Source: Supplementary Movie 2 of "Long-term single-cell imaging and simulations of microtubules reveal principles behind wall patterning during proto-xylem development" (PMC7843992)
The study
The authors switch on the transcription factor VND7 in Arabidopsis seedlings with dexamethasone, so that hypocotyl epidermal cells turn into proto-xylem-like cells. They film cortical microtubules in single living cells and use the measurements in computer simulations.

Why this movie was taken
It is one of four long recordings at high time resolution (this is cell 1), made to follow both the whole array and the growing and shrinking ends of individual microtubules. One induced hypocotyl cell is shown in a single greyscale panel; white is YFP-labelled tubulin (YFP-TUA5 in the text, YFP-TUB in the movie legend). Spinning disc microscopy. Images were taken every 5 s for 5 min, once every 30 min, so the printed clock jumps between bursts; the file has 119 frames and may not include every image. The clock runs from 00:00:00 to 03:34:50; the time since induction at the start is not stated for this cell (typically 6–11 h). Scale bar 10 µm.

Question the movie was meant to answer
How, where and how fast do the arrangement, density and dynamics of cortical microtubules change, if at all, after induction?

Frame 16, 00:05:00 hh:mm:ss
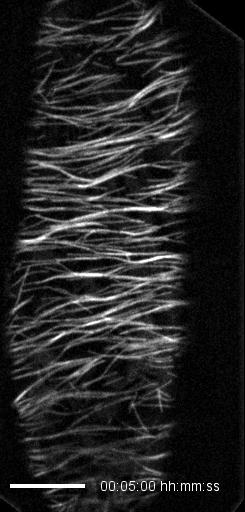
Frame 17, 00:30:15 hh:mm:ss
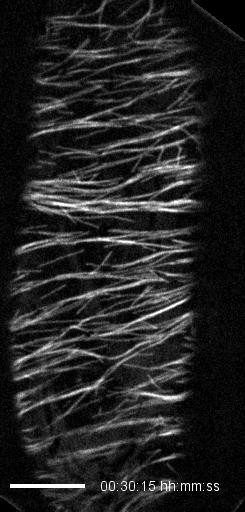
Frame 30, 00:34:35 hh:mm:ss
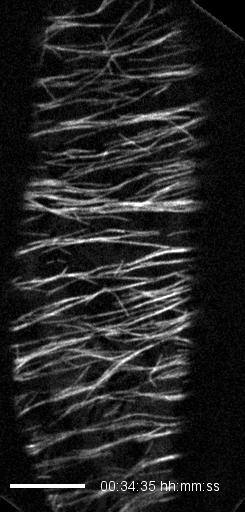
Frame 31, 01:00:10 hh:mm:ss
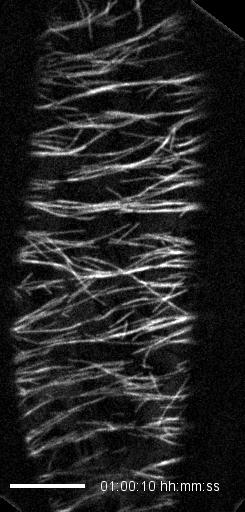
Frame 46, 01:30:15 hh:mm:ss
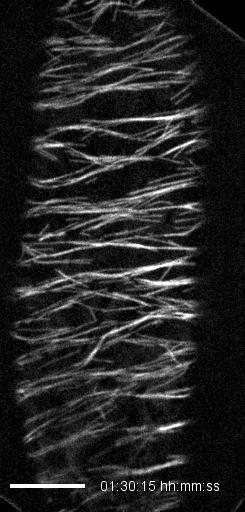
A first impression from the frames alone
A cluster of short parallel counter-tilted microtubules appears soon after long ones with the same orientation are lost. Seen: long microtubules crossing against the tilt at 01:00:10 break up by about 01:01:50. By 01:02:30 several short, nearly parallel microtubules with the same counter-tilt lie together in the sparse area. At 01:03:30-01:04:30 steep counter-tilted strands still fan from this place. Known: severing at crossovers followed by regrowth of the cut ends can multiply a new orientation during light-induced reorientation. Inference: this cell may briefly start to amplify a competing array direction and then suppress it before banding. That differs from simple clean-up of misaligned microtubules. Clustered branched nucleation could look the same.

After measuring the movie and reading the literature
Most of the "new" microtubule cluster was already there
In one plant cell turning into a water-conducting cell, a cluster of short, wrongly tilted microtubules seemed to appear after long ones broke, but 19 of 22 measured crossings of it were present before the break, and the later partial regrowth did not exceed the earlier amount.

The cell is turning its diffuse cortical microtubules into the bands that template proto-xylem wall. One hour in, a zone just below mid-cell holds microtubules tilted against the rest. The first reader saw long ones break, then short parallel ones with the same tilt, and suggested that the cell briefly multiplied a competing direction by cutting and regrowth.

What cannot be tested comes first: the file keeps one frame about every 20 s, with no katanin or nucleation label, so cutting, shrinking and branching cannot be told apart. This is one event in one cell.

The players are real. The order is mostly wrong. The upper left strand is continuous until frame 37 and halves in brightness by 38. At frame 38, when the comb becomes conspicuous, 19 of 22 counter-tilted crossings on it trace to before the loss and 18 to the first frame of the burst. Two members followed singly, L1 and L2, were there from frame 31. Thinning of a bright strand exposed fainter neighbours.

Part of the reader's account survives. After a minimum at frame 39, crossings rise from 19 to 28 and signal recovers from 25k to 32k; by frame 43 only 13 of 26 crossings trace to before the loss; and just below the bundle none of 6 at frame 38 does. So short counter-tilted microtubules do grow or arrive late. But this regains the earlier range (21-27 crossings), and signal stays at about 60% of its start. Amplification predicts an excess. The steep strands said to fan from the place stand 4-5 µm away.

The zone's counter-tilted share rose from 4% to 17% between the 30- and 60-minute bursts and was gone by 2.5 h. The rise was not filmed. Off-axis populations before banding are clear in cells 2 and 4; cell 3 was at the measurement floor.

The source paper shows this cell at 1 h (Fig. 1f, Supplementary Fig. 4a). For cell 1 it plots gap lifetimes that are not below band lifetimes at 1 h and fall from 1.5 h (Supplementary Figs 4c, 9c), fitting later clearance. Growth near 0.05 µm/s (Supplementary Fig. 3b) moves an end about 8 pixels per frame, enough for the rebound. In the nearest known case, light-induced reorientation, the new direction multiplies and takes over; here it dwindles.

Verdict: unmasking plus ordinary turnover, about 75%; amplification within the burst unsupported; mechanism of loss untested.

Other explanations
1) Crossover severing with regrowth that multiplies this direction: about 7%. For: abrupt thinning beside crossovers within 20 s, then a rebound from 19 to 28 crossings; KATANIN is in these cells (source Fig. 4). Against: the rebound only regains the pre-loss range (21-27) and the signal stays at about 60% of the start. Test needed: 5-s frames and katanin label, not available.
2) Severing that trims without multiplication: not separable from plain shrinkage; compatible with the best explanation.
3) Clustered branched nucleation as main source of the later comb: about 12%. For: one steep branch leaves the bundle in frames 34-36; 12 of 26 crossings at frame 43 are not traced beyond a single-frame gap or to 36; branching angles about 35-40° in the paper's Fig. 3h. Against: upper-left ends of L1/L2 lie off the bundle and move little in frames 37-42. No γ-tubulin label here.
4) Amplification in the unrecorded 00:35-01:00 gap: untestable; the zone's share rose fourfold then, but nucleation, bundle movement or growth from the flank would do the same.
5) Imaging artefact: under 2%.

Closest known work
Nearest opened: PMC10095967, light-induced reorientation, where katanin cuts the newer microtubule at crossovers and the longitudinal set grows exponentially (citing Lindeboom 2013, not opened). Same: two crossing directions. Different: here the number only returns to its earlier range and the direction dwindles.
PMC11811878 (opened): proto-xylem simulations; flexible microtubules can find their way back to bands. A model, not this event.
PMC4715342 (opened): small contact angles give bundling, larger ones catastrophe; ordinary rules that suffice here.
PMC7843992 (source, opened).
PMC8211667: abstract only, katanin at nucleation sites.
Left as new: nothing beyond a description of turnover of one off-axis group in one cell.

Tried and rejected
My first version said the cluster was there 'all along' and the count flat; tracing narrowed that: true at frame 38 (19 of 22), only about half by frames 41-43, and not true just below the bundle (0 of 6). L3 kymograph not used, as it is confused with the thick strand before frame 38. Automatic end-finding failed where neighbours touch (missing values). Cross-cell windows: cell 1 peaks at 17.1% on the counter-tilted side (21.3% on the other); cell 2 reaches 38.0%, cell 4 26.0/36.1% early, but the adaptive threshold leaves a floor of about 15-21% in the blurrier cells even when banded, so only early cell 2 and 4 values are trusted.

